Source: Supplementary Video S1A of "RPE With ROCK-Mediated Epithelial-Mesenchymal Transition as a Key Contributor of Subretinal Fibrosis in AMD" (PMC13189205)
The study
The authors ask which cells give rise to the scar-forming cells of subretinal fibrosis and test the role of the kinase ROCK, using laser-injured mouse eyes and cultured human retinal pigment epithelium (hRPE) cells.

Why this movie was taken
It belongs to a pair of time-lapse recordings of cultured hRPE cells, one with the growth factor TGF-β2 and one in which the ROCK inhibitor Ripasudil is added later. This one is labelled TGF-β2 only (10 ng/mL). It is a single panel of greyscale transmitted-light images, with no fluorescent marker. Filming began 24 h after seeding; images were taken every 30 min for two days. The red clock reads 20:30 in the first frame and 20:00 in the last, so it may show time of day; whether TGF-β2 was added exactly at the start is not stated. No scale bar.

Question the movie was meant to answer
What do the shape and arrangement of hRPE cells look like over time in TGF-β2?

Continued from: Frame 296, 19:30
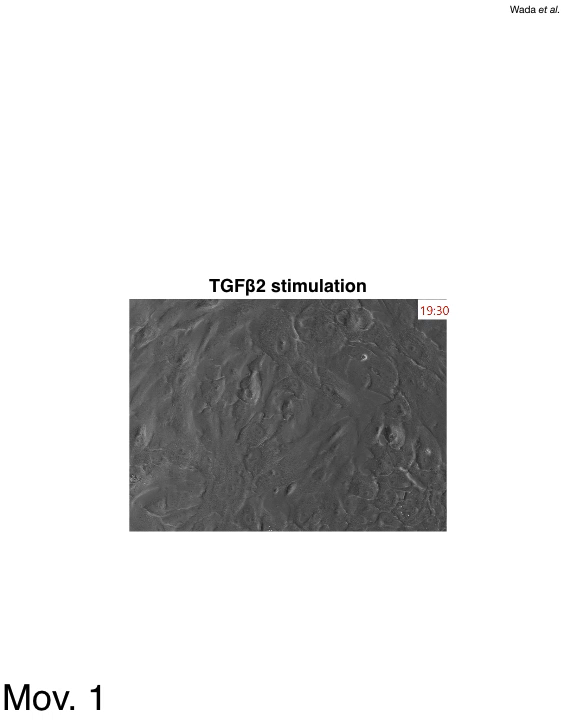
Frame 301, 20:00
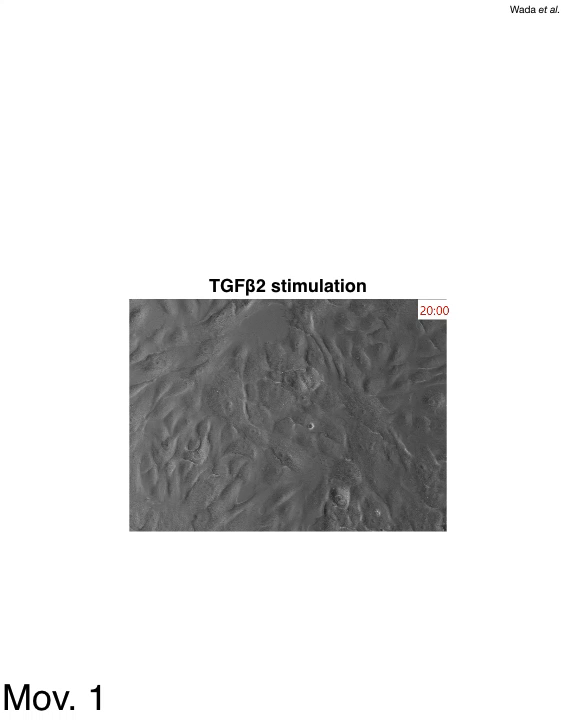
The RPE cells keep their arrangement, but most of the apparent motion is not theirs. The central granular cell, the small refractile body and the tall cells on the far flank all shift together with their spacing nearly unchanged, so the dish or stage moved. Handling for a treatment or medium change is possible, but this frame does not show it.

Allowing for that shift, the oblique spindles persist, and more narrow, roughly parallel bodies surround the granular cell. The broad cell's curved border fades, and several sharp margins soften. Cells may be drawing their cytoplasm into taller bodies through actomyosin contraction while lamellae flatten or retract, but altered focus could produce some of this relief, so I would not call it a sudden TGF-β2 response.

The newly exposed area also holds many slender cells and long parallel ridges, showing that elongation extends beyond the area followed so far. Flat cytoplasm remains between them.

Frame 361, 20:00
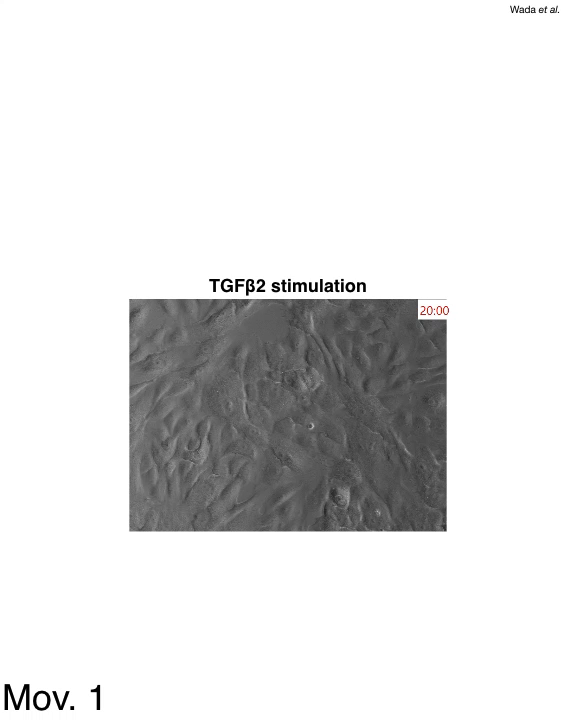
The RPE cells do not visibly change here. The granular cell, the small refractile body, the long ridges and the slender cells on the flank all keep their shapes and neighbours. The clock still reads 20:00 and this is one exposure held on screen, so it says nothing about whether the arrangement has become stable.

The held state is a mixed sheet: bundles of slender, locally parallel cells curve around broad flat cells and a few tall, granular ones. That fits a partial, patchy move away from epithelial form, with TGF-β2 and ROCK-driven tension as plausible contributors. Without an untreated control or markers, crowding and proliferation remain alternatives.

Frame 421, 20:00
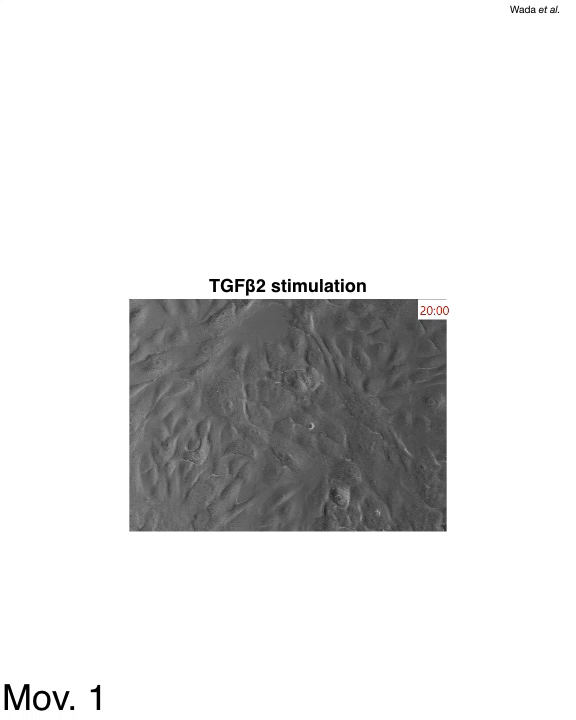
The RPE cells show no change: the slender bundles, the broad flat cells, the granular cells and the small refractile body all keep their shapes and neighbours. This is the 20:00 exposure still held, so it adds no biological time and cannot show whether the mixed arrangement has stabilised.

What the movie supports therefore rests on the earlier exposures. Under TGF-β2, these cells kept crawling, contracting and respreading. Lasting alignment grew on one side, from the spindle's upper flank toward the central granular cell, while the average over the field did not rise, so the sheet as a whole was not converted. Sustained actomyosin tension through ROCK probably contributes, but that remains an inference. The companion recording follows this same field from here under Ripasudil. It can show what these cells do when ROCK is blocked, but an untreated culture would still be needed to separate TGF-β2 from crowding and ordinary RPE motility.

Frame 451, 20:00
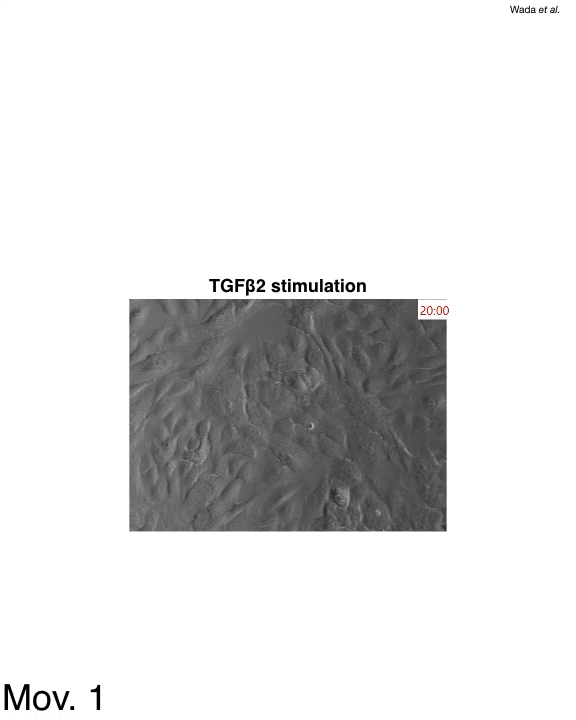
The RPE cells do not visibly change: the slender bundles, the flat cytoplasm between them, the tall granular cells and the small refractile body keep the same shapes and neighbours. This is the 20:00 exposure still held on screen. It therefore cannot show whether the cells have settled into this arrangement or would go on remodelling.

The late spread of slender cells into the flank comes partly from cells brought into view by the field shift at 20:00, which were not followed as they elongated. The firmer evidence is the alignment on the spindle's side of the central granular cell, which grew gradually from about 6:30 to 19:30. The fan lower in the centre came apart within hours, so only part of the early order lasted.

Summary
Cultured RPE cells balance actin-driven spreading against myosin contraction; in other work, TGF-β2 acting through RhoA and ROCK favours contraction and a myofibroblast-like form. At 0:00-4:00 the cells were broad, with visible nuclei, crawling and switching shape. Local elongated groups appeared from 5:00. The fan low in the centre came apart by 10:30-12:00, but alignment on one side of the central granular cell grew gradually, and by 18:30 long ridges curved around that cell. Tall cells repeatedly flattened again, one cell probably divided at 12:30, another shrank over hours into a compact refractile body, and flat cells persisted throughout.

The clock counts hours of filming. The opening 20:30 still is the exposure that follows 20:00: the companion recording shows it there and continues the same field to 48:00 under Ripasudil. The TGF-β2-only record is therefore about 20 hours long, and the 20:30 still may already include up to half an hour of ROCK inhibition.

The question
Partly answered. In TGF-β2, these RPE cells go from broad, separate-looking bodies on thin cytoplasm (4:00) through patchy slender groups (10:30) to long, locally parallel ridges curving around flat regions (18:30, 19:30). They form no uniform cobblestone and no uniform spindle sheet. Local alignment on the spindle's side of the field rose from about 0.45 to 0.60 on a 0-to-1 scale, while the field average did not rise (about 0.49 to 0.47). The field shift and abrupt gain in relief at 20:00, and the far sharper relief at 20:30, make those images poor measures of further change. Without an untreated control, the movie describes shape under TGF-β2 but cannot show that TGF-β2 or ROCK caused it.

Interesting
First, alignment outlives its members: on one side the axis persists for hours while single cells contract and respread, and by 18:30 it curves like a whorl. This could mean that neighbours steer one another, as in other crowded spindle cultures. I am fairly sure of the pattern, but not of the cause. Tracking orientation at several seeding densities, with and without TGF-β2 and a myosin inhibitor, would test it.

Second, in the companion recording many slender cells become broad ovals with visible nuclei between 20:30 and 25:00 under Ripasudil, and alignment in the region that had gained it falls from about 0.59 to 0.46. This fits a need for ROCK to hold the elongated order. Confidence is moderate, because no culture kept in TGF-β2 alone is shown for those hours and the dish had just been moved. A vehicle-treated field with live actin imaging would test it.

Third, division and loss run side by side: one cell probably divided at 12:30, and the shrinking cell never respread. TGF-β's effect on RPE growth is not simply inhibitory, since TGF-β1 stimulated proliferation of the ARPE-19 line (PMC5103415). Division could add to crowding, and so to alignment. Confidence is moderate for the division and low for its role. A live nuclear marker, a death reporter and blocked proliferation would test both.

